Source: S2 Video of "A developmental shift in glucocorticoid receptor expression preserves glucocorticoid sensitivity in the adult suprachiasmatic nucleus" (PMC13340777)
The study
The authors examine glucocorticoid receptor expression in the mouse suprachiasmatic nucleus (SCN), the brain's central circadian clock, during development, and test whether the adult SCN, including its astrocytes, is sensitive to glucocorticoids.

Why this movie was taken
It is part of the calcium imaging of acute 250 µm SCN slices from C57BL/6J mice (postnatal day 20-27), loaded with the calcium dye Fluo-4-AM, which is not cell-type specific and brightens when calcium rises. Single-plane two-photon imaging at 1 Hz; pseudocolour, apparently dark blue (low) to yellow (high). Top: 1 µM corticosterone (CORT). Bottom: CORT plus 400 µM GAP26, a peptide blocking connexin 43 hemichannels and gap junctions. Treatments were perfused sequentially over the same slice and plane, so the panels are separate recordings shown side by side in time. Clock: 0 to 242 s (the caption says 200 s). Scale bar 100 µm. Red arrows are author annotations pointing to calcium transients. Time of day and whether transcription/translation inhibitors were present are not stated for this movie.

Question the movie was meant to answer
What calcium activity occurs in astrocyte-like cells during CORT, and does it differ when GAP26 is added?

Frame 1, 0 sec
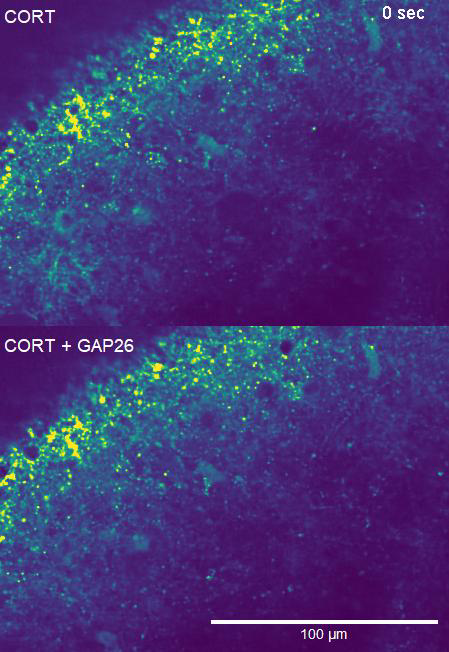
The SCN packs GABAergic clock neurons among astrocytes whose fine, branching processes wrap synapses and vessels. Astrocytes signal largely through calcium, released from internal stores or entering across the membrane, over seconds to tens of seconds. Connexin 43 can link them through gap junctions, and its hemichannels can release transmitters such as ATP. Corticosterone classically acts through receptors that alter transcription over many minutes to hours, though faster non-genomic actions are known elsewhere. The experiment asks what calcium activity astrocyte-like cells show during CORT, and whether blocking connexin 43 changes it.

At the start, the slice is already under CORT, so this is not the onset of a response. Fluo-4 is strongest in puncta and clumps along the tissue border; their persistence in both recordings suggests dye-rich or compartmentalised structures more than transients. Several pale cell bodies recur in both panels, confirming nearly the same plane. Under CORT, a bushy tuft of fine processes with a ring-like cell body nearby stands out deeper in the tissue, probably an astrocyte with raised calcium; its counterpart is faint with GAP26. One frame cannot separate that from baseline fluctuation, dye loss or slight focal drift between sequential recordings.

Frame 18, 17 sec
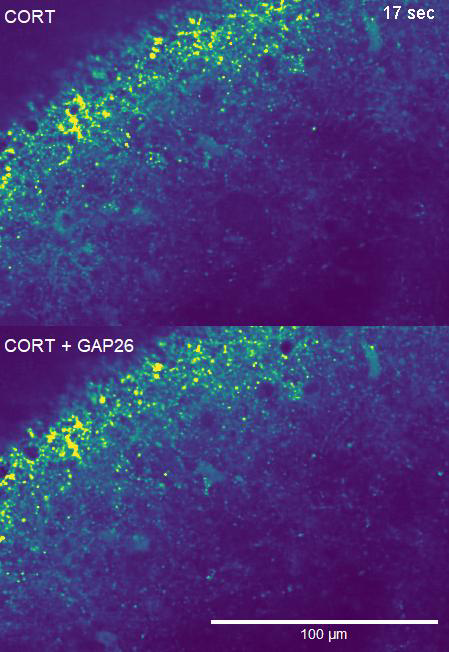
Under CORT, the astrocyte-like cell is coming down from a calcium rise that began before the movie opened. Fluo-4 in its bushy processes falls most in the first ten seconds, then more slowly, until by 17 s only a faint tuft remains. The ring-like cell body beside it stays visible, and a couple of pale cell bodies dim more modestly. The border puncta hold steady, which argues against focal drift or bleaching and strengthens the earlier reading of raised calcium in the tuft. In astrocytes generally, such a decline over seconds reflects pumping back into the endoplasmic reticulum and export across the membrane; that is probably the case here, though the movie cannot separate the routes.

While the arbor clears, one patch about 5 µm across at its edge, between the tuft and the ring, does the opposite: it brightens from about 7 s, peaks near 13 s and is still raised at 17 s. A small process compartment can therefore gain calcium while the rest of the cell loses it. No neighbouring cell follows, so there is no sign of a spreading wave. With GAP26, the same territory shows only a weaker, local flicker of a few seconds around 14 s and no arbor-wide signal. That is too short a stretch to credit connexin 43 block.

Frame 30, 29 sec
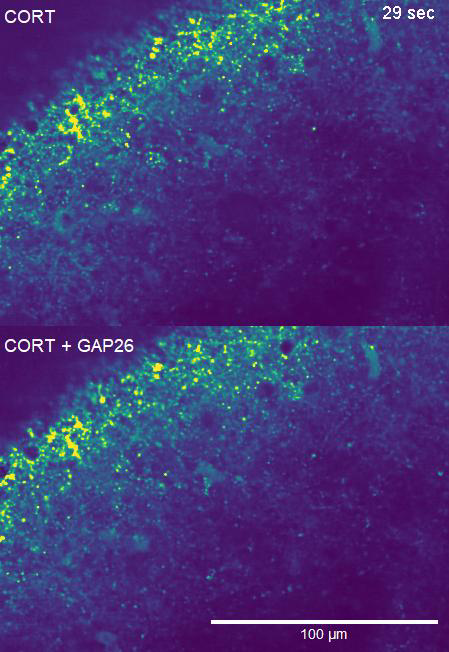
The slice is quietening in both recordings, and the astrocyte-like cell under CORT has almost finished recovering. Fluo-4 in its bushy processes slips only slightly further between 17 and 29 s, leaving a faint tuft, while the ring-like cell body beside it persists. A fast initial fall followed by this slow tail is what clearance would give as calcium nears its resting level and pumps have less to remove, although dye buffering could also stretch the tail. The small patch at the arbor's edge stays raised until about 22 s and is back near rest by 28 to 30 s, so this local rise lasts some 15 to 20 s without recruiting the rest of the cell. CORT at this point is not holding the cell's calcium high or driving rapid repeated transients.

No neighbouring cell under CORT produces a clear event, and the border puncta stay fixed. With GAP26 the pale cell bodies hold steady, but a small spot in the counterpart of the first territory, next to where the ring lies, brightens modestly from about 26 s and peaks near 28 s. Local activity has therefore probably not been abolished by the peptide, and any effect of connexin 43 block has to come from the size and frequency of events over the whole recording.

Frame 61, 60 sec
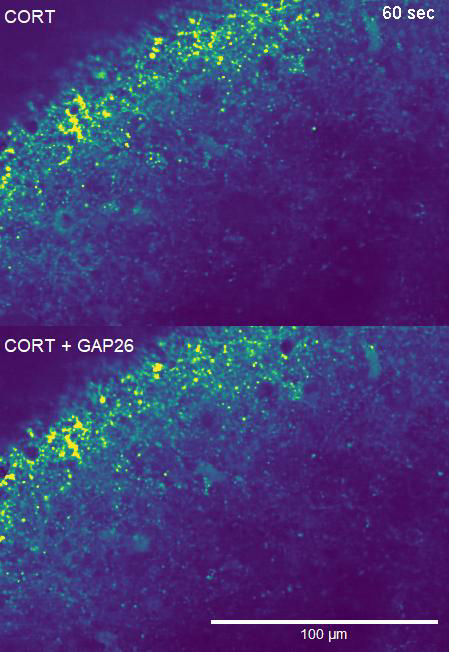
The slice stays at rest in both recordings, and the astrocyte-like cell under CORT has now settled to baseline. Fluo-4 in its bushy processes barely changes from 29 to 60 s, so the faint mesh that remains is probably resting dye signal, not calcium still being cleared. The cell does not fire again in this half minute with CORT present. Any drive from the hormone therefore produces neither fast, regular oscillations nor a sustained plateau here; sparse, irregular transients, which are common in astrocytes elsewhere, would fit.

One pale cell body deeper than the border fades slightly under CORT, perhaps from a slow fall in its calcium or gradual dye loss, while its counterpart with GAP26 stays steady. No cell in either recording produces a clear transient. Connexin 43 block therefore also causes no visible rise in resting calcium over this stretch, but its effect on transients remains untested.

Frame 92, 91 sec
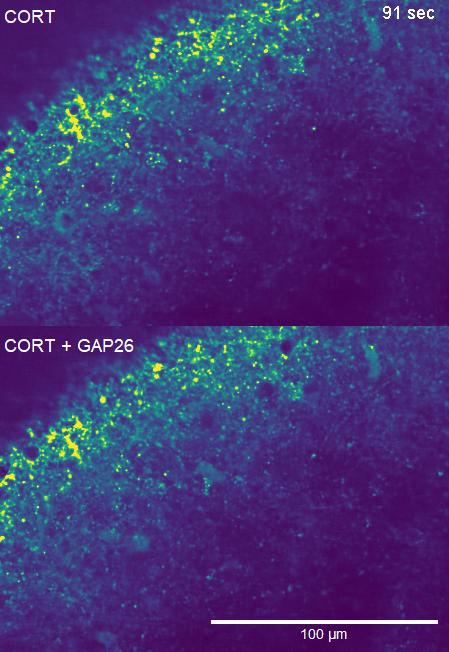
A small patch of tissue under CORT produces a local calcium rise at the edge of the astrocyte-like cell's bushy territory, at the same place that lit up near 13 s. Fluo-4 there climbs from about 63 s, peaks at 71 s and is back near baseline by 82 s, a span close to 20 s. The bright core is only about 5 µm across. A process immediately beside it brightens weakly, with a further faint rise near 84 s, but most of the tuft and the ring-like cell body do not join. In astrocytes elsewhere, such microdomain events come from local store release or membrane entry that fails to recruit the whole cell, and that may be the case here. Recurrence at one site after about a minute suggests a hot spot with its own release or entry machinery. Fluo-4 is not cell-specific, however, so a neighbouring cell or neuronal process could be the source.

The event stays confined, without a spreading wave. With GAP26, processes in the matching territory also brighten briefly, from about 68 to 73 s, more weakly than the CORT patch, while the pale cell bodies remain steady. Local events therefore occur in both recordings, and this stretch gives no reason to think connexin 43 is required for them.

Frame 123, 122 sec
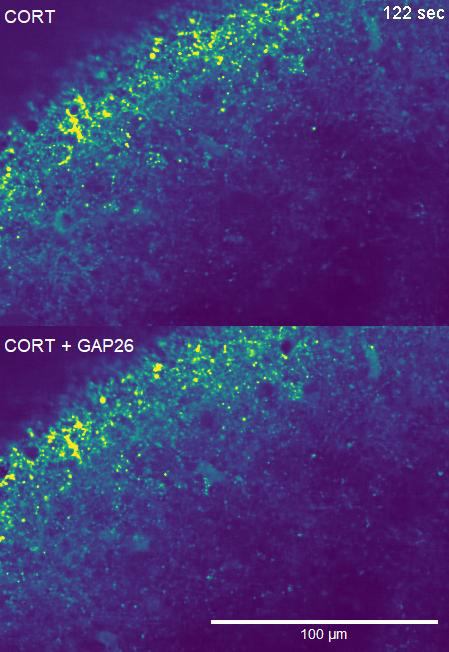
The astrocyte-like cell under CORT produces two more local calcium rises at different sites within its bushy territory. Fluo-4 brightens in a small curved patch of processes from about 91 s, peaks at 97 s and is back near baseline by about 106 s. A separate patch roughly 15 µm away rises from 106 s, peaks at 110 to 111 s and fades by 117 s. The second begins as the first ends, so a weak link through the cell is possible, but the ring-like cell body does not rise with the second event and nothing visibly travels between the sites. At 117 s the edge patch seen at 13 and 71 s flickers again for a few seconds.

Activity also appears outside this cell. A pale cell body deeper along the border and the fine mesh beside it rise weakly around 105 s, and another small pale body near the first arbor rises slowly from about 105 s to a modest peak at 117 s. With the earlier events, this supports processes that act as semi-independent compartments, as astrocyte microdomains do elsewhere; the dye still cannot exclude neuronal sources. With GAP26, the matching territory is quiet in this half minute apart from weak flicker. Sequential recording leaves rundown or a slight plane difference as alternatives to connexin 43 block.

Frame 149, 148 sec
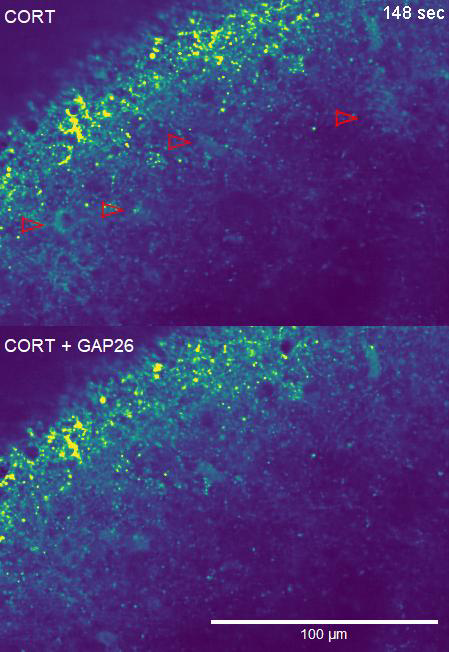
Under CORT, the slice stays near rest until about 140 s, and then a second bushy territory, deeper than the border and roughly 165 µm from the first, starts a calcium rise. Fluo-4 there is at most slightly raised at 144 s and clearly higher by 148 s, across a mesh of fine processes some 30 µm wide. That spread and texture suit one astrocyte's arbor better than a single neuronal process. The first astrocyte-like cell also brightens modestly in part of its tuft at 148 s, while the tissue on the line between the two stays quiet, so no wave visibly links them; a shared drive or coincidence are both possible.

The authors' arrows mark this new rise, the ring-like cell body and two other pale cells, but those three bodies barely change yet. With GAP26, no whole arbor lights up, but a local patch in the matching first territory brightens for a few seconds around 127 s, with a fainter one at the edge of that territory. Small events therefore persist with the peptide, while CORT alone now shows activity in two arbors at once. That is a contrast of scale more than of presence, and sequential recording still leaves rundown as an alternative to connexin 43 block.

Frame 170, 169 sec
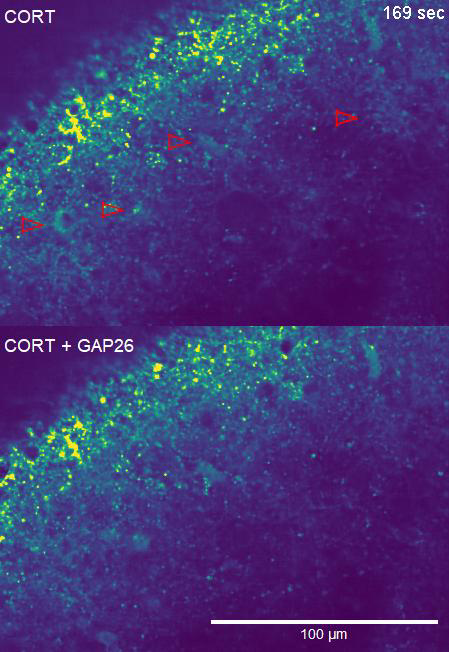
The first astrocyte-like cell under CORT now produces a much larger calcium rise, recruiting much of its arbor rather than a small patch. Fluo-4, only modestly raised at 148 s, is strong by 152 s in the processes farther from the ring, moves into a thicker branch nearer the ring by 155 to 157 s, and is close to baseline by 169 s. The ring-like cell body brightens last, near 157 s, and only weakly and for a few seconds. This order suggests that the rise ran along the arbor toward the body and nearly died out before invading it, perhaps because regenerative store release weakened on the way. Clearance takes about ten seconds.

The second, distant territory stays raised until about 162 s and then fades only partly. It rose slightly earlier than the first, but the tissue on the line between stays quiet, so nothing shows one cell triggering the other. A third, dim and elongated territory deeper in the tissue also begins a slow rise after about 150 s. With the opening decline, the first cell has now had two large events roughly 150 s apart, supporting sparse recurrence. With GAP26 the matching processes show only a weak, local rise near 167 s and nothing arbor-wide, consistent with connexin 43 supporting large events, though rundown remains possible.

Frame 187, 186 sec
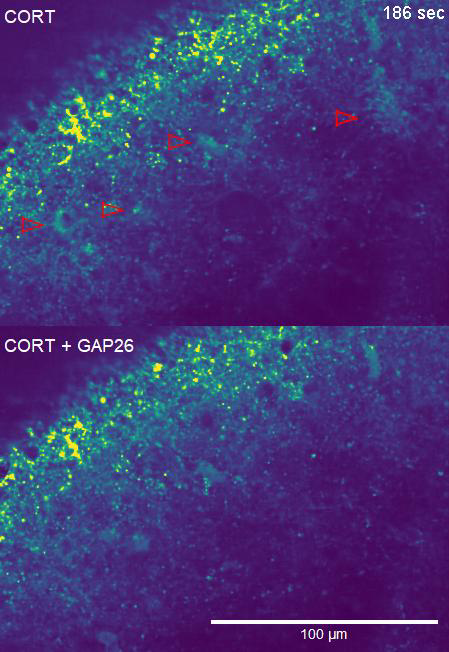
Calcium activity under CORT now becomes more distributed, with four separate sites rising within about 15 s. The small arrowed body near the first astrocyte-like territory brightens briefly, strongest around 175 s and mostly recovered by 183 s. The second, distant arbor fires again before it has fully recovered: its mesh of fine processes climbs from about 172 s and is still raised at 186 s, roughly 30 s after its previous rise began. The arrowed pale cell body between the two territories creeps up at first, then rises clearly from about 179 s to a maximum at 186 s, together with a halo of fine processes around it, which makes it look like a third astrocyte-like cell. From about 180 s the edge patch of the first arbor lights up, at the same hot spot as at 13 and 71 s.

The staggered onsets and the lack of a moving front between the sites argue against a single travelling wave, although the dim territory deeper in the tissue stays slowly raised. A shared diffusible signal, perhaps ATP through connexin 43 hemichannels, could still raise the odds of firing, but that is a guess. The pale body could yet be neuronal. With GAP26, the matching arbors stay close to rest in this interval.

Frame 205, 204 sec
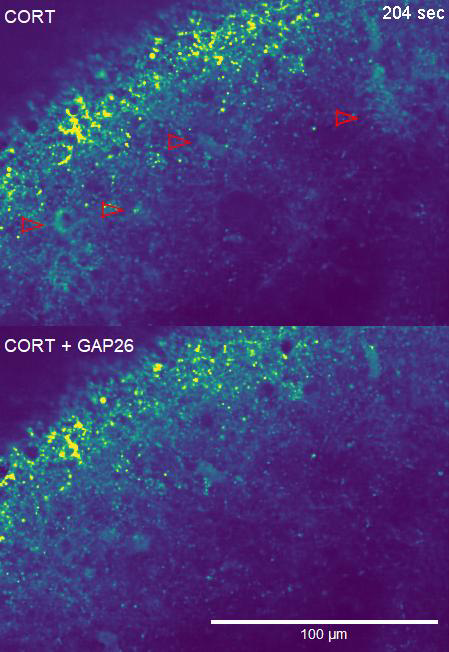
The first astrocyte-like cell under CORT begins another calcium rise that recruits successive parts of its arbor. The edge patch that peaked at 186 s fades only partly and stays moderately raised to 204 s. From about 195 s, Fluo-4 increases along fine processes beside the ring-like cell body, and by 201 to 204 s the strongest growth lies in processes farther from the border, roughly 20 µm from the starting patch. Because the patch never fully switches off, slow spread within one cell by store release recruiting neighbouring compartments is possible, as is independent firing of several compartments. The large rise before this peaked near 155 s, so recurrence here is irregular, not fixed at about 150 s.

The second, distant arbor dips slightly near 194 s and then reaches its largest rise so far at 203 to 204 s, over a mesh about 40 µm across, with its strongest site shifting among its processes. The pale cell body between the territories declines to near baseline by about 200 s, giving it a transient of about ten seconds at half height. With GAP26, one patch about 5 µm across brightens from 198 s, peaks near 202 s, and lies at the position matching the CORT hot spot. This local event needs no arbor-wide rise around it and shows that the site remains capable of calcium signalling with the peptide present.

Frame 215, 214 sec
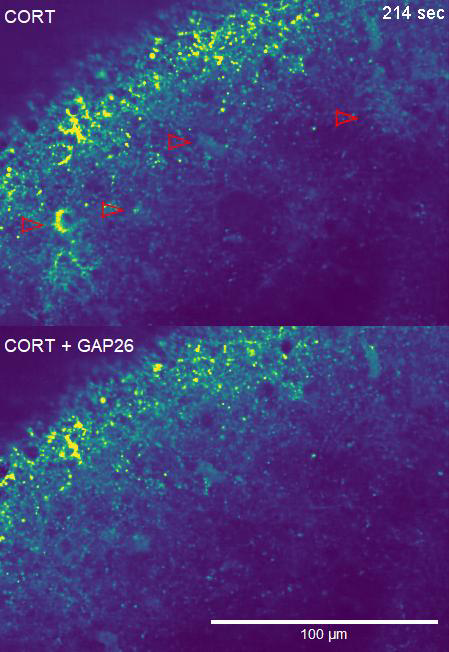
Under CORT, the first astrocyte-like cell turns its process activity into a near whole-cell calcium rise that reaches the ring-like body. The far processes are already half risen by about 203 s; the thicker branch nearer the ring follows, brightening from 207 s and passing half its rise near 209 s; the ring passes half its rise about 1.5 s later and peaks at 213 to 214 s. This process-to-body order suggests that summed process activity crossed a threshold for regenerative store release. In mouse cortex, an astrocyte's soma joins when more than about 23% of the arbor is active, and the surge needs type 2 IP3 receptors (PMC11649242); in hippocampus, some rises that start in distal processes fade before reaching the body (PMC11089000). The movie cannot identify the source here.

Being last in sequence both now and, weakly, at 157 s makes the ring a good candidate for this arbor's soma; on this reading the earlier rise largely failed to invade it. The crescent would fit cytoplasm around a dim nucleus, but a process or endfoot wrapping another structure remains possible.

The distant arbor declines as this cell peaks, so the two are not synchronised. With GAP26, the local patch fades by about 207 s, and neither arbor nor ring shows any comparable rise, with rundown still not excluded.

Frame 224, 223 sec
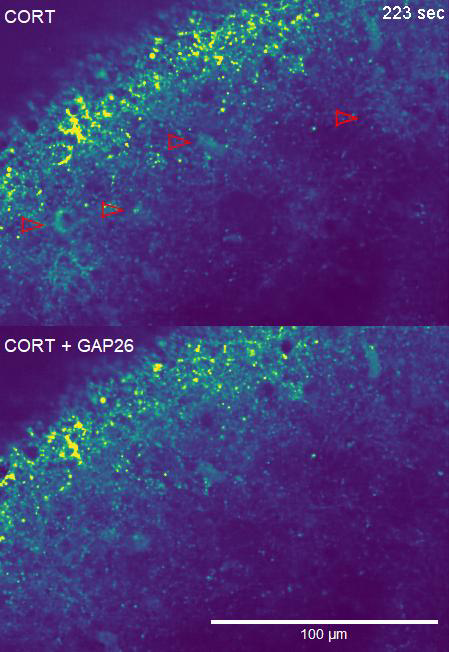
The first astrocyte-like cell under CORT is clearing its near whole-cell calcium rise, with the ring-like body recovering faster than the arbor. Fluo-4 in the ring is still strong at 216 s, has lost over half of its rise by 218 s and is only a faint crescent by 223 s, so its rise lasted roughly ten seconds. The processes, active since about 195 s, fade more gradually and keep a visible mesh. Thin processes, with much membrane per volume, might be expected to clear quickly, so their slower decline probably reflects residual local release or entry. The ring's brief response fits a regenerative release that ends as stores deplete or release channels inactivate, though neither is shown here.

The distant arbor continues toward baseline, while the pale body between the territories begins a second rise: it climbs steadily from about 215 s and by 223 s has gained about half of what it did at 186 s. It starts about as the ring peaks, but no front crosses the tissue between them, so a causal link is not shown. With GAP26, a local group of processes in the matching first territory brightens from about 212 s, peaks near 218 s and fades, without involving the rest of the arbor or the ring. Small events thus continue with the peptide while the near whole-cell event has no counterpart.

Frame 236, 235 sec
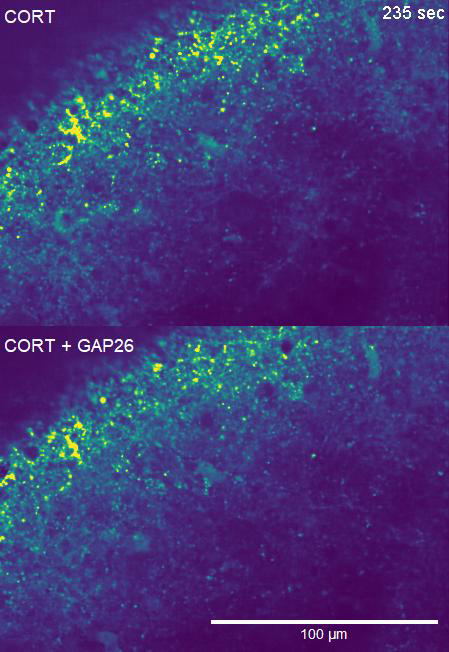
The first astrocyte-like cell under CORT finishes clearing calcium from its arbor, while a short process leaving the ring-like body on the side away from the arbor becomes active. Fluo-4 in the bushy processes fades steadily and is close to the resting mesh by 233 to 235 s, about 20 s after the ring's peak. The ring itself settles to its resting crescent by about 226 s and then stays level. The short process rises from about 228 s and is strongest near 235 s, so it is a separate local event that neither the arbor nor the ring visibly shares. If the process belongs to the same cell, it shows that one branch can fire while the body and the opposite branches are clearing, perhaps with their stores not yet refilled. The bright puncta farther along were partly covered by an arrow until 231 s, so they are not evidence of spread.

The pale body between the territories keeps climbing until about 229 s and then holds a plateau at least as high as its peak at 186 s. A sustained rise after an earlier brief one means this cell does not have a single stereotyped response. The distant arbor shows no clear new event. With GAP26, the matching arbor stays near rest, with weak local flicker and no comparable rise.

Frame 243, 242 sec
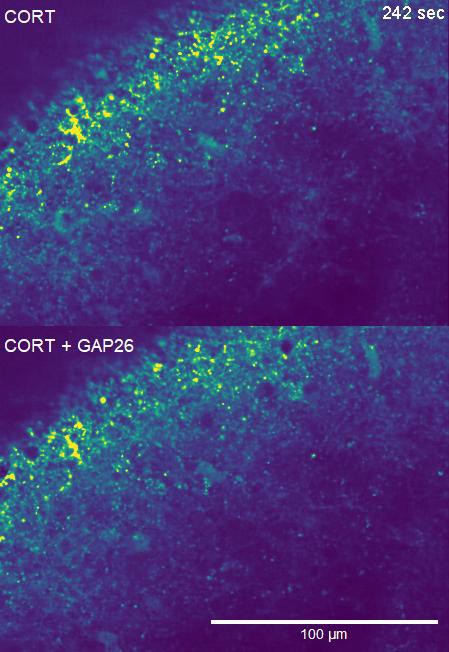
The short process beside the ring-like body under CORT is coming down from its local calcium rise, while the ring and the first arbor are at rest. Fluo-4 in the process is strongest at 234 to 235 s and fades to a partly raised level by 240 s; the ring keeps its resting crescent throughout. The slice is not fully quiet, because the pale body between the territories is still on its plateau and ends the movie near its brightest.

Over the whole movie, CORT was accompanied by irregular, mostly unsynchronised transients ranging from 5 µm patches to nearly whole arbors. With GAP26, small local rises of similar size on the tissue continued in the first territory, one of them at the same hot spot, but they were weaker and no arbor or cell body was recruited. Connexin 43 signalling may therefore support the growth of local events into large ones rather than their start. This is tentative: the peptide cannot separate hemichannels from gap junctions, and the plane, dye loading or cell health may have changed between recordings. Without a CORT-free recording, this movie also cannot show that the hormone triggers any of these events.

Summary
SCN astrocytes signal through calcium in fine processes and sometimes cell bodies, and connexin 43 can couple them or release transmitters. Under CORT, the slice opened with one bushy, astrocyte-like arbor recovering from a rise, near rest by 29-60 s. A second arbor about 165 µm away and two pale cell bodies were also brighter at 0 s than at 60 s. Local events came and went in the first arbor: a hot spot about 5 µm across at its edge fired at 13, 71, 117 and 186 s, and other patches at 97 and 110 s. Two pale bodies rose weakly at 105 and 117 s. Larger activity returned from 145 s: the second arbor rose and stayed active, peaking at 204 s; the first arbor peaked near 155 s with only a weak ring response at 157 s; and several sites were active at 175-186 s. From 195 s the first arbor's processes brightened, and its ring-like body joined, peaking at 213-214 s. A short process beside the ring rose at about 228-240 s, and the pale body between the territories ended on a raised plateau. No moving wave front was seen. With GAP26, small local rises continued in the matching first territory (clearest at 28, 70, 127, 202 and 218 s), but no whole arbor or cell body was recruited.

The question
The movie answers partly. During CORT, astrocyte-like cells show irregular transients, from small process patches to near whole-cell rises. With GAP26 activity differs in scale more than in presence: local events persist, generally weaker, one at the same hot spot that fired under CORT, while arbor-wide and cell-body events are absent, most plainly beside the CORT rises at 155 and 211-214 s. The cause is less certain. There is one slice, a fixed order, no CORT-free or washout recording, and a dye without cell specificity. The ring-like body is barely visible with GAP26 and the border pattern differs slightly, so a small shift in focal depth, dye loss or rundown could contribute. In other systems Gap26 closes hemichannels within minutes and disrupts gap junctions after 30 min or more (PMC3456916), so the unstated exposure time matters. A role for connexin 43 in enlarging events is plausible but unproven, and hormone triggering is untested here.

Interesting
1. In the first cell, activity at 155 s and again at 200-214 s ran from far processes to the nearer branch to the ring-like body. The first time the ring rose only about a fifth as much as the second. This resembles the cortical rule that the soma joins once more than about 23% of the arbor is active, through type 2 IP3 receptors (PMC11649242). Moderate confidence, from two events; test with astrocyte-targeted GCaMP, faster volumetric imaging and IP3R2 knockout.

2. Local events survived GAP26 while large ones did not. Microdomain initiation may not need connexin 43, whereas growth to a whole arbor may, for instance through released ATP. Low to moderate confidence, since rundown could also spare small events; test with reversed treatment order, washout, Gap19 against gap-junction blockers, and purinergic antagonists.

3. Distant arbors and pale bodies were raised at 0 s, mostly quiet around 60 s, then active again from 145 s without a visible wave, and the pale body between the territories switched from a ten-second transient at 186 s to a plateau from about 229 s. A shared diffusible or neuronal drive could create loose episodes. Low confidence, since coincidence is possible; test with long recordings, shuffled-event statistics, tetrodotoxin, and post hoc labelling with neuronal and astrocytic markers.

